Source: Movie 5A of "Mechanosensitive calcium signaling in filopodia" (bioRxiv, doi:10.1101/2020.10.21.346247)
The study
The authors use optical tweezers to pull on single filopodia (thin, actin-rich membrane projections) of cultured human cells, and image calcium inside them.

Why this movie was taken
It belongs to a set of pulling experiments testing whether the calcium channel Piezo 1 and integrin-mediated adhesion matter. The cell is a living HEK-293 Piezo 1 knockout cell expressing mApple-myosin X, which promotes filopodia and usually clusters at their tips, and the calcium sensor GCaMP6f. A bead coated with concanavalin A, held in the optical trap, is attached to the tip of one filopodium. In this set-up, pulling is done by moving the microscope stage, and so the cell, away from the trap at about 5 nm/s. Left panel: bright field with GCaMP6f (green, brighter when calcium rises) and myosin X (red). Right panel: GCaMP6f only. The printed clock runs from 0 to 604 s; with 152 frames, this is about 4 s per frame. No scale bar; when pulling starts or stops is not stated.

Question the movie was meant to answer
Does calcium change in the pulled filopodium or elsewhere in the cell, and if so, where and when?

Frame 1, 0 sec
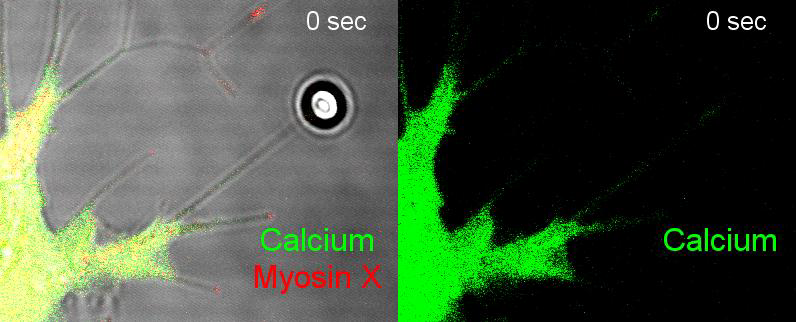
The HEK-293 cell extends filopodia, thin membrane tubes around bundled actin, from its edge and from a broad protrusion at its side. In filopodia generally, actin assembles at the tip and flows rearward, while myosin X walks tipward and can link actin to integrins. Here myosin X marks the tips of several free filopodia, including a brighter patch on a long, branched one, but no clear cluster shows where the held filopodium meets the bead. Concanavalin A binds sugars on many surface glycoproteins, so the bead grips the membrane without engaging integrins specifically. Pulling should tense the membrane and load the actin core; without Piezo 1, any calcium entry would need another route, perhaps other stretch-sensitive or voltage-gated channels.

At the start, the held filopodium runs straight from the protrusion to the bead, consistent with tension, though force cannot be read from this frame. GCaMP6f is only faint and speckled along its shaft, with no local calcium hotspot. The thicker cell body and protrusion look far brighter, largely because they hold more sensor, so this contrast does not prove higher calcium. The body is near display saturation and could hide a rise; the protrusion and filopodia leave more room to see one.

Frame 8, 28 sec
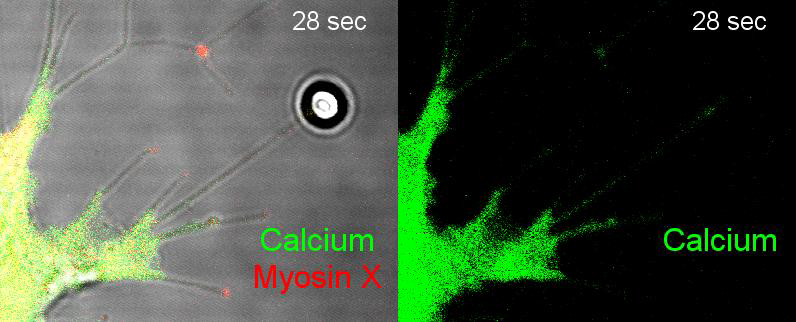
The cell is remodelling its free projections, while the held filopodium shows no convincing calcium rise. On the long branched filopodium, the distal myosin X patch travels toward the cell, reaching the branch point by about 16 s and staying there. Myosin X also appears along the side branch and seems to gather at the same junction. This rearward travel opposes myosin X's usual tipward walking, so the patch is probably carried by actin flow or a retracting membrane bulge. A faint GCaMP6f spot accompanies it, which could reflect local cytoplasmic volume or bleed-through rather than calcium.

The side protrusion spreads a thin sheet between its projections, and a short filopodium grows from it. Its GCaMP6f signal dims near the base and evens out later, as expected if cytoplasm redistributes, though a small calcium change cannot be excluded. The upper filopodia that lie still on the substrate already slide steadily away from the bead, by about a tenth of its diameter, so the stage pull is probably under way. The bead does not follow: the held filopodium is still giving up slack or lengthening without visibly loading the trap. Its shaft stays straight, with only flickering speckles near the bead.

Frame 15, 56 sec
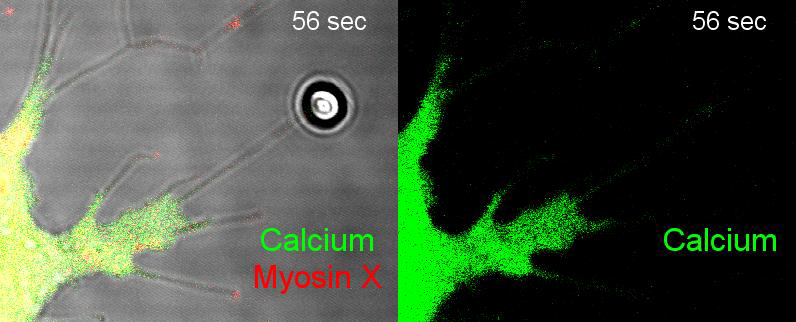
The cell pushes its side protrusion out along the base of the held filopodium, with no clear calcium response in the held shaft. Between 40 and 48 s a sheet, probably driven by branched actin, fills the space between the held filopodium and its lower neighbour. The protrusion's lower corner then withdraws. GCaMP6f fills the new sheet without a hotspot, while the neighbour's shaft and the held shaft look somewhat fainter, so advancing cytoplasm explains the change better than calcium entry. This shortens the exposed held filopodium from its base, which could alter its load apart from the slow pull.

On the branched filopodium, the myosin X patch stretches at the junction and splits by 40 s: one part jumps outward along the distal arm, and a fainter part spreads toward the cell as the side branch shortens. My earlier rearward-flow reading is therefore incomplete. Tipward walking may drive the outward part, but a moving membrane bulge or opposed actin bundles could also divide the patch.

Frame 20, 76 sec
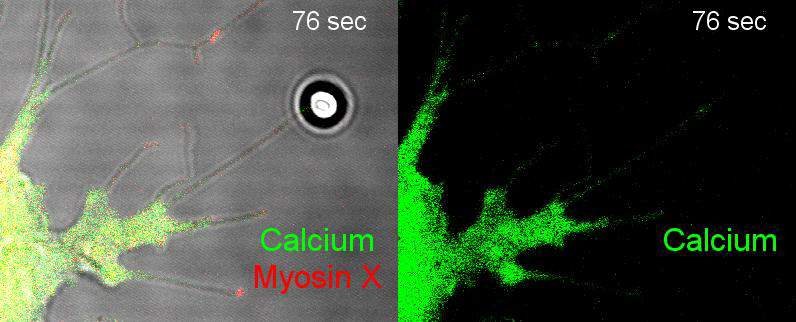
The bead begins to feel the pull, while the held filopodium still shows no calcium rise. After holding still as the cell slid away, the bead edges toward the cell from about 68 s, by roughly 0.04 µm at 76 s if the stage moves at 5 nm/s, so slack is probably used up and tension is starting to build. GCaMP6f in the shaft and at the bead end stays within its earlier flicker. The bead's image changes too, suggesting a small shift in its height.

The cell meanwhile narrows the sheet it had spread along the held filopodium's base and redeploys its edge elsewhere. The sheet contracts toward its core, the upper spike broadens into a lobe from about 64 s, and the cell body sends out a new ruffle by 72–76 s. GCaMP6f dims at the protrusion's neck, probably because cytoplasm is thinning there.

Beside the held shaft's base, a side filopodium with a faint myosin X spot appears from about 68 s and reaches far outward by 76 s. Rapid actin assembly could extend it, though a filopodium peeling off the shaft or swinging into focus is possible.

The branched filopodium's myosin X patch drifts back toward the junction and brightens, so its earlier outward jump was not sustained tipward walking.

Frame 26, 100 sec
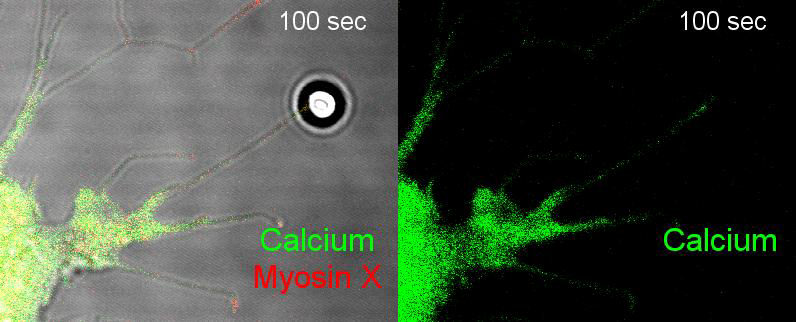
The held filopodium now keeps a stronger GCaMP6f signal at its bead end than along most of its shaft, and this follows the onset of load. The bead has moved toward the cell since about 70 s, reaching roughly 0.1 µm by 100 s; the tip signal starts at 80 s, is strongest at 84 s and persists, with flicker, to 100 s. The order fits stretch opening a calcium channel near the bead, without Piezo 1. The protrusion and cell body dim and free filopodia show no matching gain, which argues against a cell-wide rise. Extra cytoplasm, membrane gathering or a change in the bead's height could still contribute. At the base, the protrusion narrows into a cone along the shaft, perhaps drawn by tension or filled by cytoplasm.

The free filopodia lengthen or bend with myosin X at their tips: the upper one turns sideways, the lower one kinks, and the middle one hooks. Their tips are probably weakly anchored, so growth or drag can bend the actin bundles. The side filopodium by the held shaft disappears by 84 s.

On the branched filopodium, myosin X splits at the junction and most moves outward along the distal arm, so tipward transport regains support.

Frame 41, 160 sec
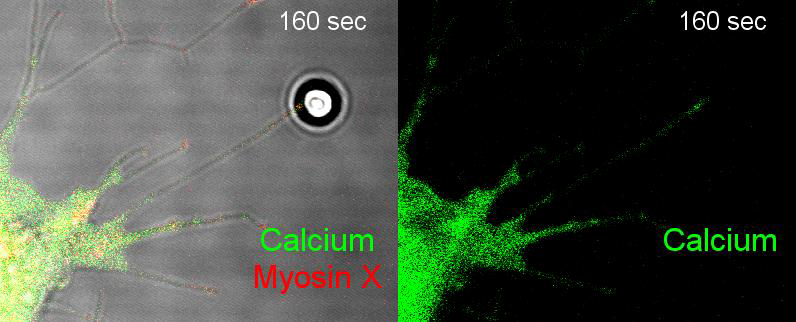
The held filopodium fires a series of brief GCaMP6f flashes, its clearest transients so far. Its bead end is dim at 112 s, flashes at 120 s, drops back at 124 s, flashes more strongly at 128 s with the shaft, fades over 132–140 s, and flashes again along the shaft at 144 s before going dim at 148 s. Free filopodia show no matching tip flash, and myosin X does not rise with it, which favours brief local calcium increases over cytoplasm or focus. Piezo 1 is then not strictly required; another channel probably admitted calcium, which diffused or was pumped away. The bead creeps steadily toward the cell, to about 0.25 µm by 160 s, so load is rising, but no step in it matches a single flash.

Meanwhile the protrusion withdraws its cone from the held filopodium's base, exposing more shaft. Its rear lobe brightens at 128–140 s, and by 152–160 s a spreading edge of the cell body has merged with it. Cytoplasm piling up could explain this, though calcium may contribute. Myosin X concentrates in the lobe as a bulge fills the upper filopodium's base. The lower filopodium straightens and shortens, probably retracting its actin.

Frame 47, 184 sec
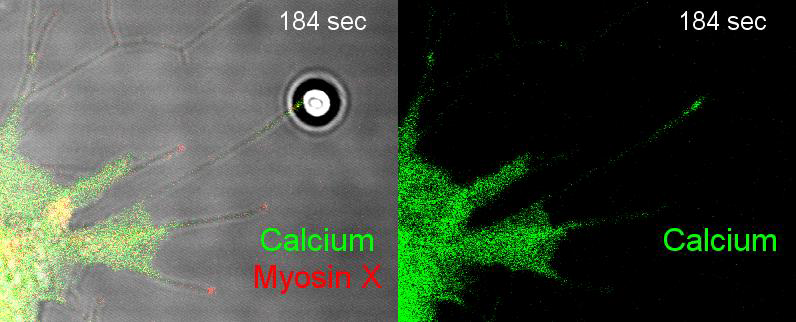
The held filopodium is mostly quiet, with one weak candidate calcium rise at its bead end. GCaMP6f is faint there from 164 s and becomes a compact tip signal only at 184 s, while the shaft nearer the cell stays dim. Myosin X does not brighten to match, and neighbouring filopodia show no tip flash, so local calcium entry without Piezo 1 remains plausible. A single frame cannot exclude better focus or membrane gathering at the bead. The bead keeps creeping toward the cell, so rising load alone does not guarantee a strong pulse.

The cell meanwhile reshapes its protrusion into two arms. The upper filopodium's base fills into a thick finger, the cleft beside it deepens, and a sheet spreads below, up to the held filopodium's base. Branched actin and cytoplasmic inflow probably drive this. The rear lobe's GCaMP6f patch fades as material spreads, but myosin X stays concentrated there.

The middle filopodium's hooked tip swings sideways at 168-172 s, then straightens by 176 s, suggesting a weakly anchored tip. Myosin X sharpens at this tip and the lower one, consistent with tipward transport.

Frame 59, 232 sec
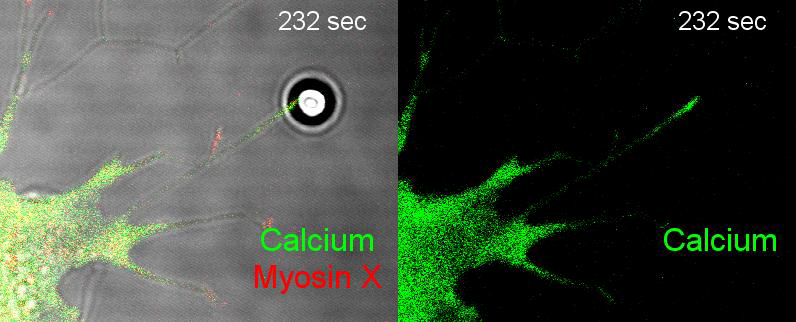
The held filopodium shows a strong candidate calcium transient, then a weaker one, at its bead end. The 184 s signal has gone by 188-192 s, and only a small return follows at 208-212 s, partly on the mid-shaft. At 224 s GCaMP6f rises along most of the shaft, strongest toward the bead; it drops at 228 s and partly returns over the distal shaft at 232 s. Myosin X does not rise to match, so the repetition strengthens the case for pulsed calcium entry without Piezo 1. The bead creeps steadily toward the cell, about 0.5 µm by now, so load is growing, yet the pulses are intermittent, as if channels open and calcium is cleared between openings.

The upper filopodium's myosin X-rich tip reaches the held shaft by about 212-216 s and projects beyond it by 224 s. Contact could have contributed to the flash, but they may merely cross at different heights.

The cell webs the cleft between its arms with a thin sheet, while the lower arm narrows and brightens, probably because its cytoplasm gathers. The rear myosin X patch disperses by 208 s.

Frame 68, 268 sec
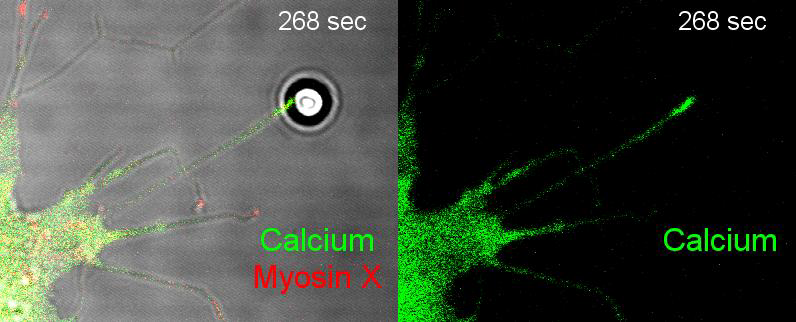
The held filopodium ends its 232 s calcium pulse within 8 s, then fires in quick succession. GCaMP6f is faint along the shaft at 240 s, flickers weakly at the bead end at 244-256 s, pulses along the shaft at 260 s, drops at 264 s and rises more strongly at 268 s. The protrusion gets no brighter and no free tip flashes, so a local rise without Piezo 1 still fits best. Separate rises and falls within 4 s argue against slow membrane or cytoplasm gathering at the bead, and fit repeated channel openings with fast clearance. The bead now moves toward the cell nearly as fast as the stage moves the cell, so the filopodium hardly lengthens any more.

The upper filopodium's distal part swings out of the focal plane at 240-244 s, then folds across the held shaft by 248 s, its myosin X tip now on the other side. The held shaft stays straight, so they probably cross at different heights, weakening contact as the trigger.

The cell drains its upper finger into thin strands and fills the cleft, while the body spreads a new edge. The lower filopodium bends, probably from weak anchorage.

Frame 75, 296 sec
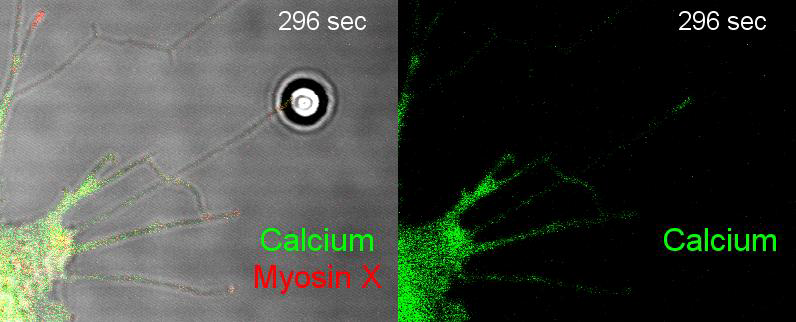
The held filopodium is pulsing faster, and its most extensive pulse so far reaches almost to its base. GCaMP6f stays high at the bead end to 272 s, collapses by 276 s, returns at 280 s and stays high, lights nearly the whole shaft at 288-292 s, then falls to a faint tip signal at 296 s. Neighbouring filopodia stay visible through both dips, arguing against focus loss. Calcium probably enters mainly near the bead and spreads along the shaft, though openings along the shaft are possible; Piezo 1 cannot be the channel here. The bead keeps moving toward the cell at nearly the stage's speed, without a step at either collapse, so the pulses are not ended by a visible drop in load.

The cell meanwhile withdraws its protrusion, far more than the stage movement accounts for, exposing more held shaft. As the bead does not speed up to match, the edge probably slides back along the shaft rather than dragging it. As the protrusion narrows, cytoplasm probably packs into its tip and the thickening upper finger, explaining their brighter GCaMP6f. The upper filopodium's folded, myosin X-bearing end now meets or crosses the middle filopodium.

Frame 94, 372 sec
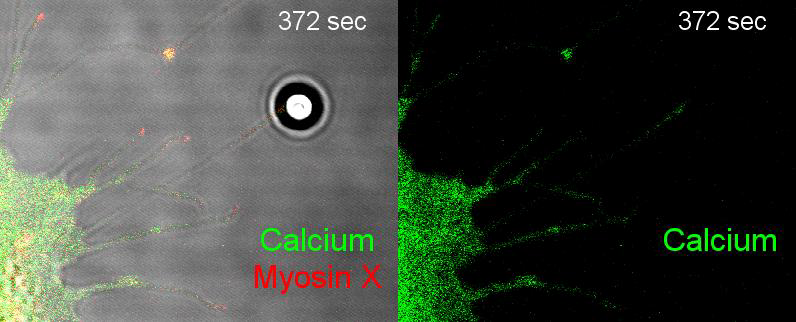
The pulling regime changes, yet the held filopodium keeps firing. The substrate-lying filopodia, which had slid steadily away from the bead, stop at about 300 s, so the stage has stopped; by 304 s the bead jumps about 0.15 µm toward the cell in one frame, then only settles slowly. A slip or release from the trap would do this, or a sudden extra tug by the cell, so the load from here on is uncertain. A weak tip flash coincides with the jump at 304 s. The bead end then stays weak to 332 s, pulses along the distal shaft at 336 s, more strongly and further at 348 s, and again over 364-368 s, falling by 372 s. Each is strongest toward the bead, so entry there followed by spread toward the cell fits best. Continued stretching is therefore not needed for further pulses.

The cell withdraws its protrusion to about 340 s, then spreads a broad sheet over the bases of the upper filopodia. The body dims and then brightens, but a focus shift visible in bright field overlaps this, so calcium there cannot be judged; the later brightening is probably cytoplasmic inflow with the spread.

On the branched filopodium, myosin X travels from the distal arm back to the junction by 336 s, gathering into a compact patch whose GCaMP6f spot probably reflects a membrane bulge.

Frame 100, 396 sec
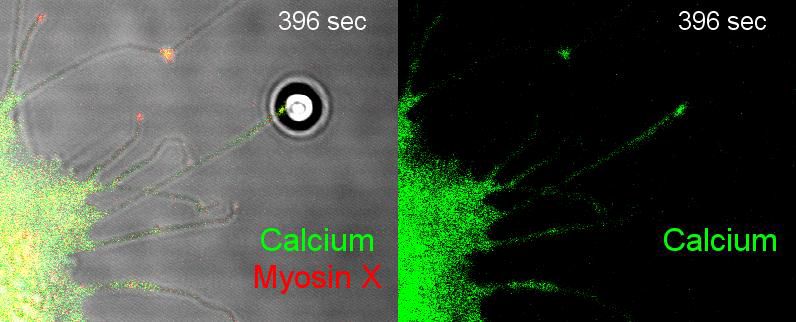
The held filopodium resumes rapid calcium pulsing. GCaMP6f brightens at the bead end at 376 s, spreads down the distal shaft at 380 s and falls at 384 s. After a smaller partial return at 388 s, it dims and then lights the tip and most of the shaft at 396 s. Free filopodia do not pulse with it, so local entry without Piezo 1 still fits. The bead barely moves, so no step in load is evident.

The cell body brightens steadily from 384 s while its outline changes little, making spreading alone, my 372 s explanation, less adequate. A slow calcium rise is plausible, but thickening or the focus shift seen in bright field could contribute, especially as myosin X also looks stronger there. The body edge draws into a cone at the held filopodium's base, perhaps under tension.

One upper filopodium folds into a hook as its tip myosin X fades, probably through weak anchorage. The lower filopodium's bulge flattens by 392 s as its contents spread along the shaft.

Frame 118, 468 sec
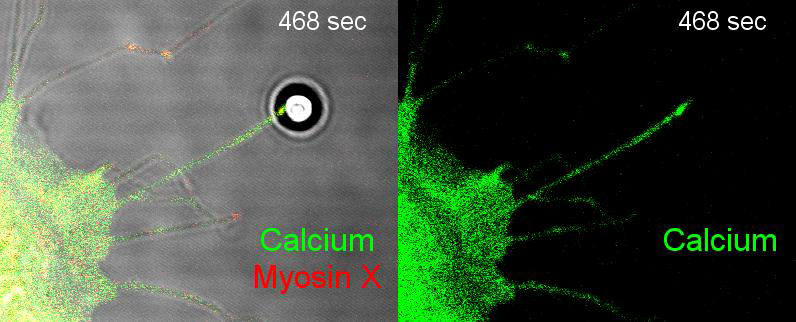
The held filopodium pulses irregularly, quietens, and then fires one of its strongest calcium pulses. GCaMP6f at the bead end falls by 404 s, flashes at 408 s, drops at 412 s, rises over 416–424 s and is faint at 428–444 s. A brief flash at 452 s interrupts the lull, and at 468 s the tip and shaft light down to the base. A faster recording of the same cell (Movie 5B) also catches a flash of about 1.5 s near 462 s that falls between these frames, so more pulses occur than are seen here. Myosin X remains visible beside the bead during the lull, so the tip has probably not lost focus or cytoplasm; falling calcium fits better. Neighbouring filopodia do not flash brightly, and the bead holds still, so channel gating or clearance may set the timing rather than a step in load. Piezo 1 is again not needed.

The cell spreads a sheet between the filopodial bases by 408–420 s, then its edge pulls into concave arcs between them, as expected when contractile tension acts between anchored points. The body's GCaMP6f becomes patchy as a ridge forms, favouring thickness changes over the slow calcium rise I suggested at 396 s. One upper filopodium shortens into a thick spike.

On the branched filopodium, part of the junction's myosin X moves toward the cell by 468 s, with its GCaMP6f spot, probably as a membrane bulge or on actin flow.

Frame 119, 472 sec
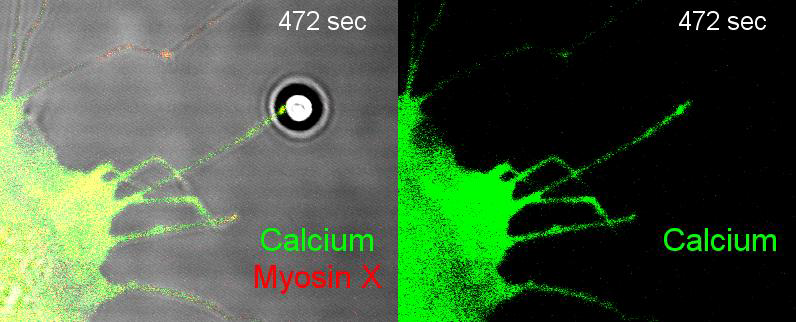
The cell fires a large regional calcium rise, the first convincing one outside the held filopodium. Within one 4 s frame, GCaMP6f saturates the lobe that roots the held filopodium and its neighbours, and the upper, middle and lower neighbours brighten along their shafts too. The lobe's outline changes little, so cytoplasmic inflow is an unlikely explanation. The signal falls off toward the rest of the body, and the lowest and branched filopodia barely respond, which argues against a uniform focus or gain change. The lobe's red signal also rises, probably from GCaMP6f bleed-through, though thickening may contribute.

The held filopodium was bright first, at 468 s, and its bead end and distal shaft stay bright now. The faster recording of the same cell (Movie 5B) resolves the order: the held tip and shaft light at about 467 s, the base it shares with the middle filopodium at 468.5 s, the middle filopodium at 469 s, and the lobe with its upper and lower neighbours at 470 s, peaking at 471 s. A signal spreading from the held filopodium into the cell therefore fits well, perhaps amplified by store release or further channel opening. Earlier strong pulses did not spread this way, and the bead holds still, so what let this one through is unclear. Piezo 1 is not required.

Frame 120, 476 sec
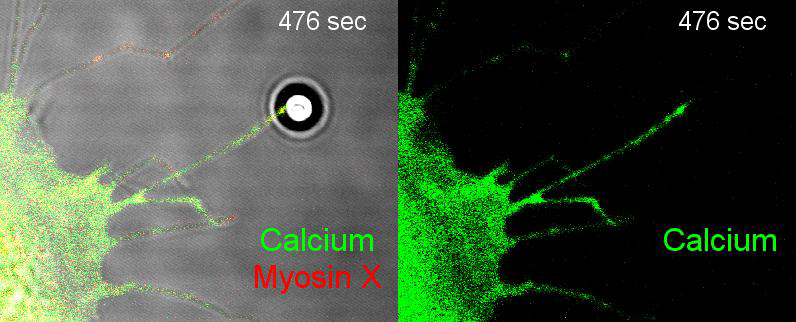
The cell ends its regional calcium rise almost as fast as it began. Within 4 s, GCaMP6f in the lobe falls from saturation to a grainy signal, and the upper and lower neighbouring filopodia dim along their shafts. The lobe keeps its outline, so loss of cytoplasm cannot easily explain the drop. Pumps in the plasma membrane and internal stores, along with diffusion into the body, probably cleared the calcium once its source closed. The lobe's red signal falls too, supporting bleed-through over the thickening I allowed at 472 s.

The held filopodium does not follow the lobe down: its bead end stays bright and its shaft remains clearly lit. That favours continued entry near the bead over calcium supplied from the lobe, although slower clearance in a thin tube is possible. The shared root of the held and middle filopodia and the middle one's bend also stay bright, perhaps from local thickness or residual calcium. The bead holds still, so no step in load accompanies the recovery.

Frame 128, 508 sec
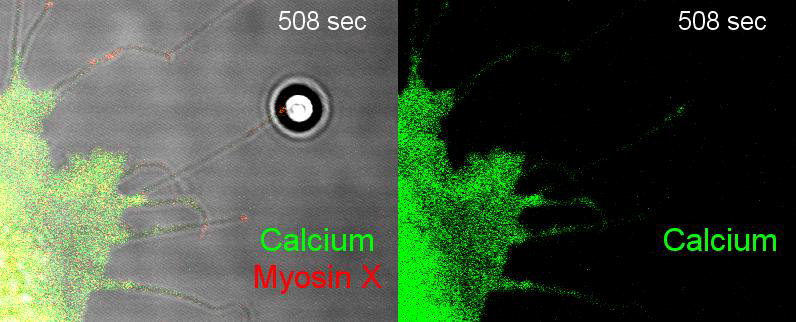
The held filopodium sustains calcium entry near the bead, its longest bright phase so far, then shuts it down within one 4 s frame. GCaMP6f stays high at its tip through 504 s while the shaft dims at 492 s and partly recovers, then both collapse at 508 s. Myosin X remains beside the bead, so lost focus or cytoplasm is unlikely; closing channels plus rapid clearance fit better. The bead holds still, so no large force drop or detachment is evident. That collapse also makes slow clearance, my alternative at 476 s, unlikely for the tip.

The root shared with the middle filopodium brightens again by 484 s, dims to about a third by 492 s together with the shaft and the middle filopodium, and returns with them at 496–500 s. It therefore carries calcium rises of its own or passed on from the held shaft, not only extra thickness; after 508 s its remaining brightness may be thickness as it broadens. The lobe meanwhile turns its upper spike into a ragged, spreading sheet, probably by branched actin growth; the earlier calcium rise may have promoted this, but similar spreading preceded it.

On the branched filopodium, myosin X fades at the junction from 496 s and strengthens nearer the cell, suggesting rearward transport.

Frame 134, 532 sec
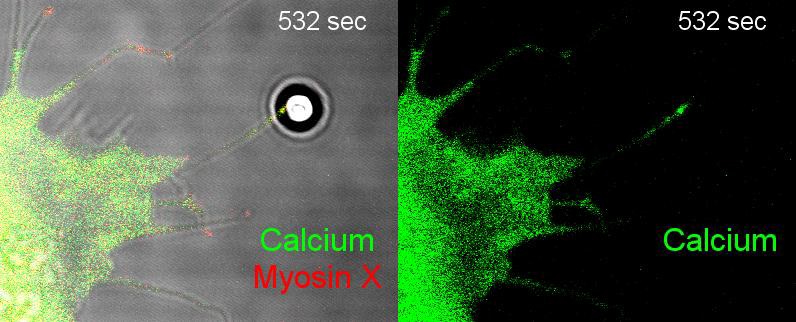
The held filopodium stays quiet for about 16 s, then fires another calcium pulse at its bead end. GCaMP6f is only a faint, flickering trace through 524 s, rises at the tip and distal shaft at 528 s, and holds at a similar level at 532 s. The stretch next to the cell stays dim and free filopodia do not flash, so entry near the bead, without Piezo 1, again fits best. The bead holds still.

Meanwhile the cell advances its lobe as a sheet, extending a spike along the held shaft's base that sharpens into a cone by 532 s. Branched actin probably drives this, and it shortens the exposed shaft. The sheet reaches the shaft just before the pulse, so altered load could contribute, though similar advances occurred without one. Faint folds beside the lobe contain little GCaMP6f, suggesting very thin membrane ruffles.

On the branched filopodium, myosin X moves back outward from about 520 s, so the rearward transport noted at 508 s was not sustained.

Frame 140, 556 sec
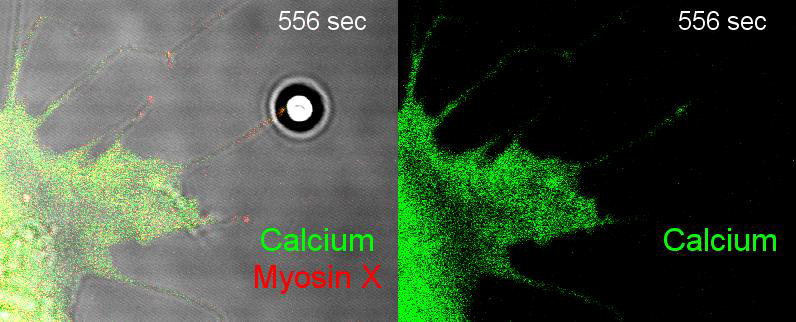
The held filopodium ends its new calcium pulse within 4 s and then stays quiet. GCaMP6f at the bead end falls sharply by 536 s and remains a weak, flickering trace through 556 s, while myosin X stays beside the bead and becomes clearer along the distal shaft from 548 s. Channel closure and clearance therefore fit better than lost focus, and myosin X accumulation alone does not raise calcium. The bead holds still.

The cell meanwhile advances its lobe as a sheet, closing the cleft below the held shaft and engulfing the middle hooked filopodium by 548 s, probably by branched actin growth. GCaMP6f fills the sheet without a surge like that at 472 s, so spreading here needs no large calcium rise.

The folds beside the lobe become spikes, one a slender filopodium with a myosin X tip by 548 s, so they were not merely transient ruffles. On the branched filopodium, myosin X gathers at the junction by 536 s, then weakens from 552 s.

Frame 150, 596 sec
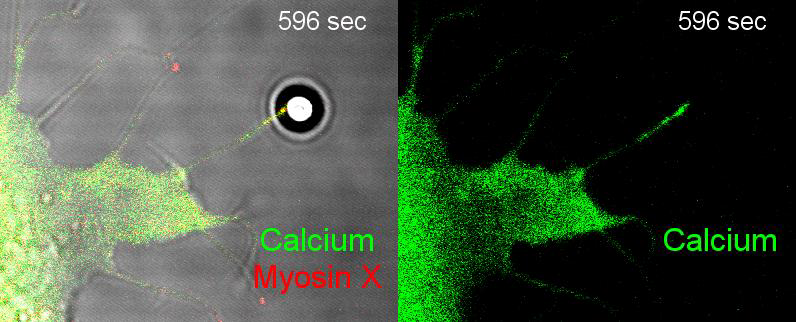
The held filopodium fires two more strong calcium pulses separated by a lull. GCaMP6f is a faint trace to 568 s, lights the tip and shaft at 572 s, is back to a trace at 576 s, and stays there to 592 s while myosin X builds up beside the bead. By 596 s the tip and distal shaft are bright again, with the signal weakening toward the base. A rise and fall within 8 s points to brief channel opening and fast clearance. Myosin X gathering during the lull again shows that its accumulation alone does not raise calcium, although it might strengthen the actin-membrane link that carries load. The bead holds still and no free filopodium flashes, so local entry near the bead without Piezo 1 still fits best.

The cell thins its lobe's neck while GCaMP6f concentrates toward the outer rim, probably because cytoplasm redistributes. From the upper edge, a slender filopodium lengthens quickly and carries myosin X to the branched filopodium's junction by 584 s, consistent with tip growth; whether the two touch or merely cross is unclear. Myosin X near that junction now may therefore belong partly to this newcomer. At the lobe's point, a free myosin X tip swings widely, suggesting weak anchorage.

